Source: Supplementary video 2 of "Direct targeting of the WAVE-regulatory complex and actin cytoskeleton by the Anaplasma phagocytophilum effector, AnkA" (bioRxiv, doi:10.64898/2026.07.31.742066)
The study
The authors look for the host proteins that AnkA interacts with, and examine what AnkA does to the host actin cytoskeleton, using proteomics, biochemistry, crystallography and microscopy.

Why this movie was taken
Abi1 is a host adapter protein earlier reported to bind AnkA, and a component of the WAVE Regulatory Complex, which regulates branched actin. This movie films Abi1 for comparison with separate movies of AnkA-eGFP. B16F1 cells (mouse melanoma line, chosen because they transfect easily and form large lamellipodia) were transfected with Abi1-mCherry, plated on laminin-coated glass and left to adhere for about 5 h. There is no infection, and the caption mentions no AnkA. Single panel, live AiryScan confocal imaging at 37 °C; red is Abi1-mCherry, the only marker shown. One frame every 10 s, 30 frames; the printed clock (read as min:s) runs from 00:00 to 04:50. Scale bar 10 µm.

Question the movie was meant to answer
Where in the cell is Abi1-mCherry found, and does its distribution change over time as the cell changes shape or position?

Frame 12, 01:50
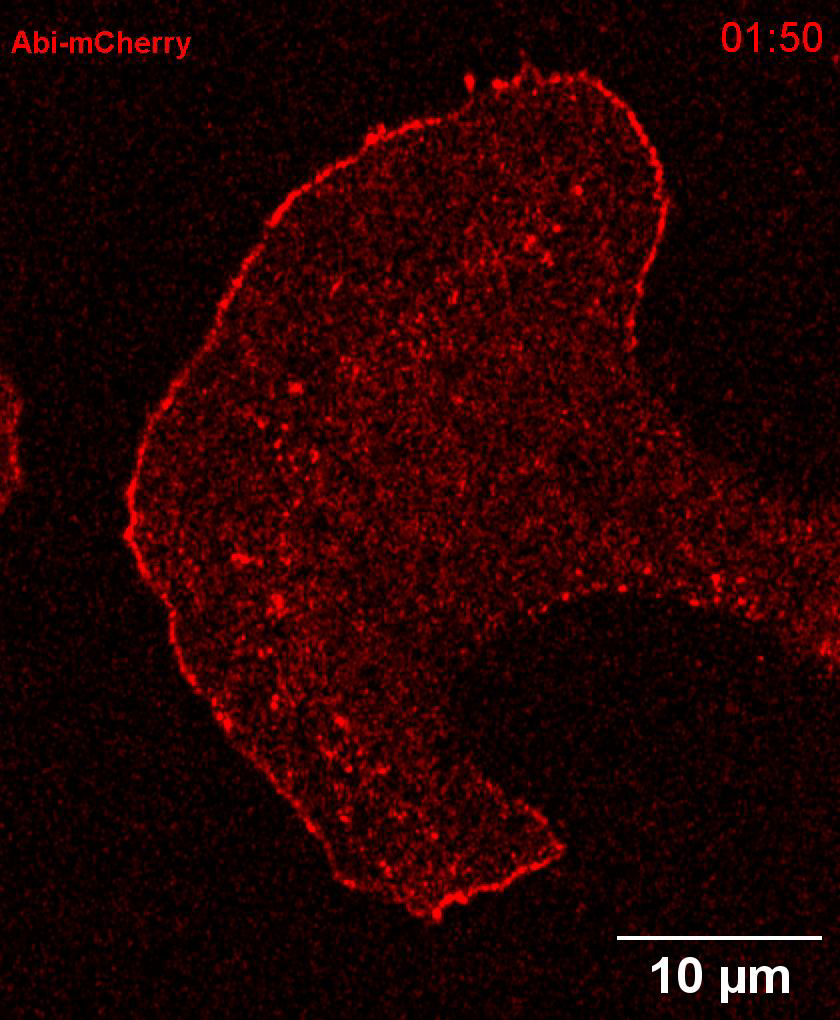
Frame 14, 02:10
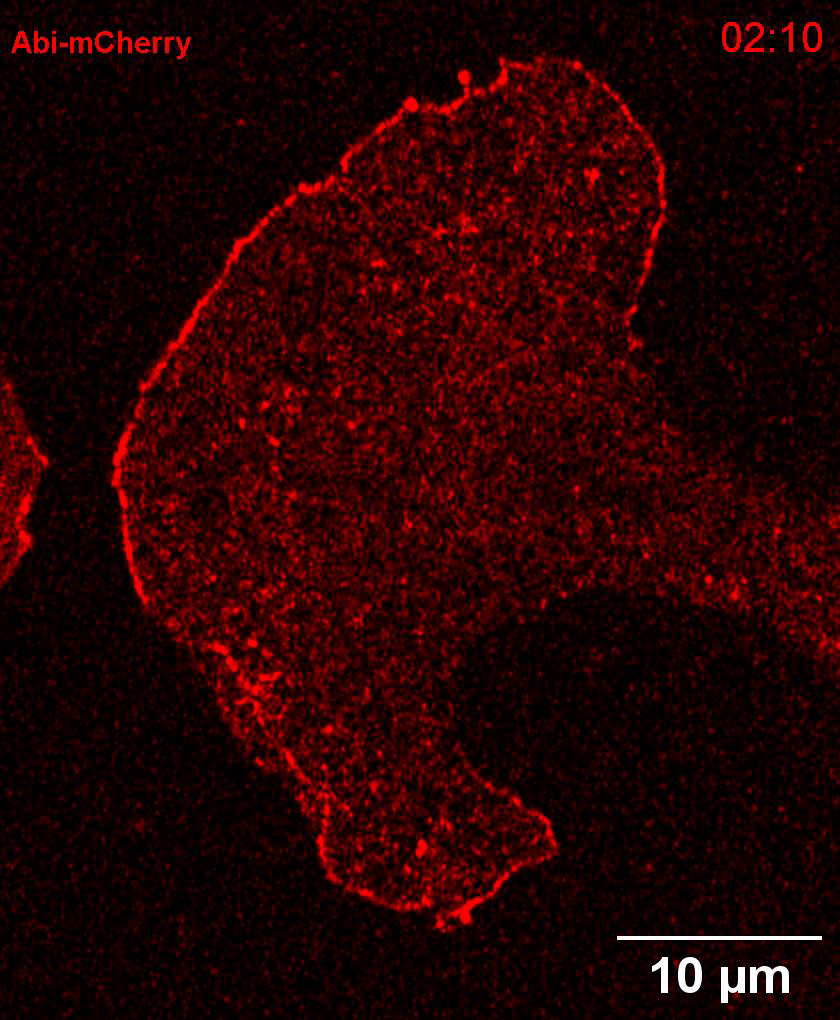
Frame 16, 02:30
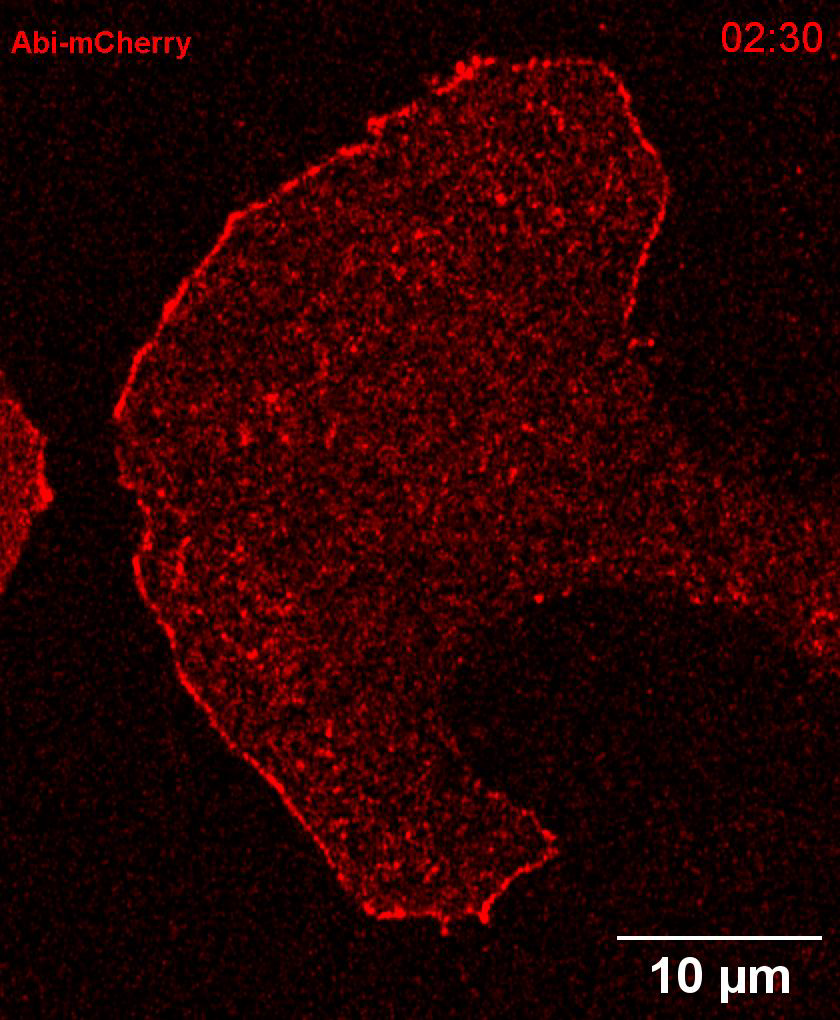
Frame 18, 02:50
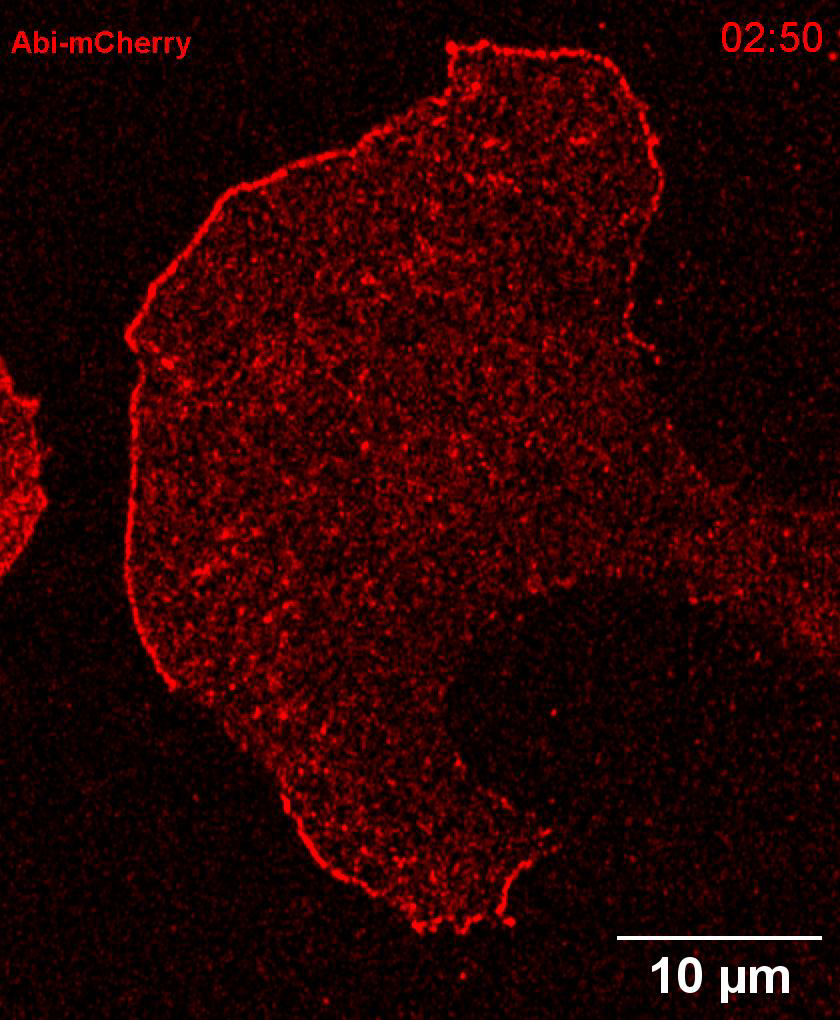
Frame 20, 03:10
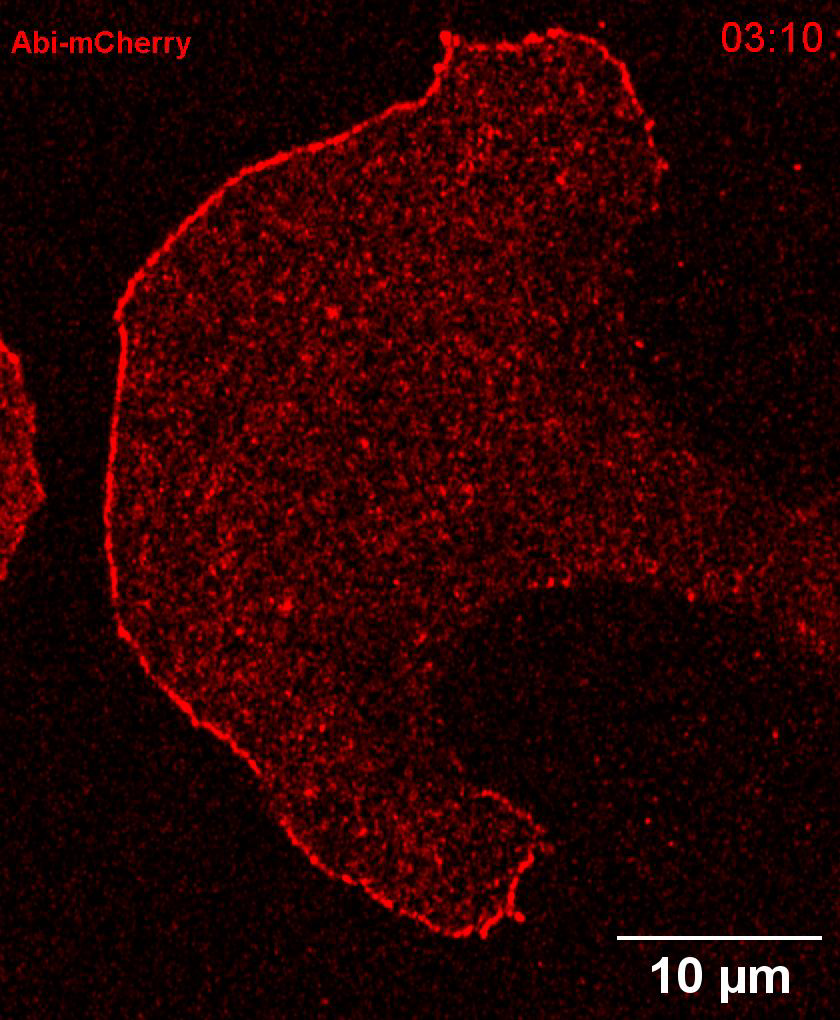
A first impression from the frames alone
A break in the Abi1 line travels along the rim as a moving front, with Abi1 restored behind it. Seen: Abi1 is lost at the lower flank at 02:10. The upper border of the break jumps several µm along the rim by 02:20, then moves about 2 µm or less per 10 s. Abi1 is back behind it within about 10-20 s, so by 02:50 the gap is a narrow step between two lined rims. An earlier break (frames 6-12) also moved up the rim while its origin recovered. Known: lateral protrusion and Rac/WAVE waves occur in other cells. Inference: this is a wave of WAVE complex loss followed by re-recruitment, not simple widening of a retraction. The fast start and slow finish suggest two mechanisms, perhaps mechanical peeling first and then signalling or polymerization-limited movement.

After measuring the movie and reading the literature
Abi1 gap travels sideways with a retraction wave
In one mouse melanoma cell, a short stretch of the leading edge collapsed and its line of Abi1 thinned or broke; over about 40 s this collapse passed sideways along the front, while the stretch behind it advanced again and mostly regained Abi1.

What cannot be tested comes first: this is one Abi1 cell, filmed every 10 s, without actin, Rac or adhesion markers. The cause of what follows is therefore open.

The leading edge of this B16F1 cell carries a thin line of Abi1, part of the WAVE complex that drives branched actin. The lower flank collapsed four times. One collapse, the one reported, clearly travelled along the front; an earlier one probably did; two stayed where they began.

In the reported event, frames 13-18, the collapsing stretch occupies the next part of the rim in each interval: 196-225°, 172-191°, 158-171°, 152-167°, 146-149°. This order survived 12 combinations of smoothing and threshold. The upper border moved 6.1, 3.8, 1.6 and 1.7 µm per 10 s. The first stretch was already protruding while its neighbour collapsed, so this is not simple widening. Its Abi1 fell from 1.09 to 0.66 of the frame median, then returned to 0.86, 0.93 and 1.00. Focus was steady.

Several results count against a tidy story. Abi1 on its own is patchy: dim patches do lead the front in each frame, but others coexist, and the dimmest point does not move steadily. The earlier wave nearly vanishes in its middle intervals under a stricter threshold and lies in dim frames. The AnkA-eGFP movie shows gaps that open and are re-lined, but no ordered travel. The statistical order test was post hoc.

My reading is a sideways-travelling retraction wave, with Abi1 lost on average where the edge collapses and regained where it advances. Whether Abi1 leaves first is unsettled: it is normal before retraction in frames 12-25 (1.03) but reduced in frames 3-11 (0.78). Bright material inside the break suggests that the edge may fold or lift locally. The proposed fast-peeling then slow-signalling sequence is not supported, since recoil depth stays similar and the weaker wave has no fast start.

The paper's Fig. 3B shows stills matching frames 13, 16, 19 and 22, two with an interrupted front, but reports only recruitment at the edge.

Lateral edge waves and neutrophil WAVE waves are established, as are travelling protrusion waves in keratocytes and Abi1 at the B16-F1 edge. What is left as new is one example of Abi1 following such a wave in this cell type: useful for planning faster imaging, not a new phenomenon.

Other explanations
1. Independent breaks opening at unrelated sites: about 10%. For: coarse sampling; two flank collapses did not travel; other dim Abi1 patches coexist; AnkA breaks are not ordered. Against: abutting ordered sectors in all settings; random placement gives this order in 0.06% of draws, but post hoc and idealised.
2. Simple widening of one retraction: about 3%. Against: the origin protrudes at +2.2 µm/min while the next sector retracts.
3. Rim leaving the focal plane or folding (ruffle) as the main cause: about 10%. For: bright irregular Abi1 just inside the break in frames 14-16; no z-stack. Against: steady global focus and an outline that itself moves in by about 1 µm. A local lift accompanying the collapse is not excluded.
4. Two mechanisms, peeling first then signalling: not supported. Wave 2 does slow down, but recoil depth stays 0.9-1.35 µm, the first step is a single interval, and the weaker first wave has no fast start.
5. Geometric meeting of two protruding fronts: fits the late step (frames 18-26), not the negative velocities of frames 13-18.

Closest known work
Nearest by phenomenon: PMC10332813 (opened), a review stating that lamellipodial protrusions and retractions may travel laterally along the membrane (citing Döbereiner 2006, Machacek and Danuser 2006, Barnhart, Ryan) and that Hem-1/WAVE waves organise leading-edge protrusion in neutrophils. Same: lateral edge waves, WAVE waves. Differs: no Abi1 or B16F1 case in the passages read.
Nearest by system: PMC8478917 (opened), Abi1 at the very edge of protruding lamellipodia in B16-F1 cells; protruding segments interrupted by small retractions. Differs: no travelling Abi1 gap in the passages read.
PMC3086868 (opened): travelling protrusion waves in keratocytes at high adhesion; no Abi1 in the passages read.
PMC5923236 (opened): only its reference list was returned, including 'Lateral membrane waves constitute a universal dynamic pattern of motile cells'.
PMC7380942 (opened): Rho/Rac waves from front to rear, not along the rim. PMC13015326 (opened): WAVE1 in protrusions; no lateral wave in passages returned.
PMC1945039 and PMC3318135, ids tried from memory for the Weiner and Ryan originals, were not in the collection.
LEFT AS NEW: only that Abi1 loss and return follow such an edge wave in one B16F1 cell.

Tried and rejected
Global defocus or bleaching in frames 13-18; saturation; simple widening; the two-mechanism reading. My own claim that the wave clearly happens twice was weakened after the threshold test. Abi1-only tracking of the dimmest point failed to give steady motion. Ordered travel in the AnkA movie was looked for and not found. A pooled rank correlation of angle on time for wave 2 gave -0.23 because interval 17-18 also holds a new flank collapse at 211-237°. Segmentation of frames 29-30 and of AnkA frame 6 fails and was not used for edge conclusions; the pooled AnkA correlation of a check did include its frame 6.

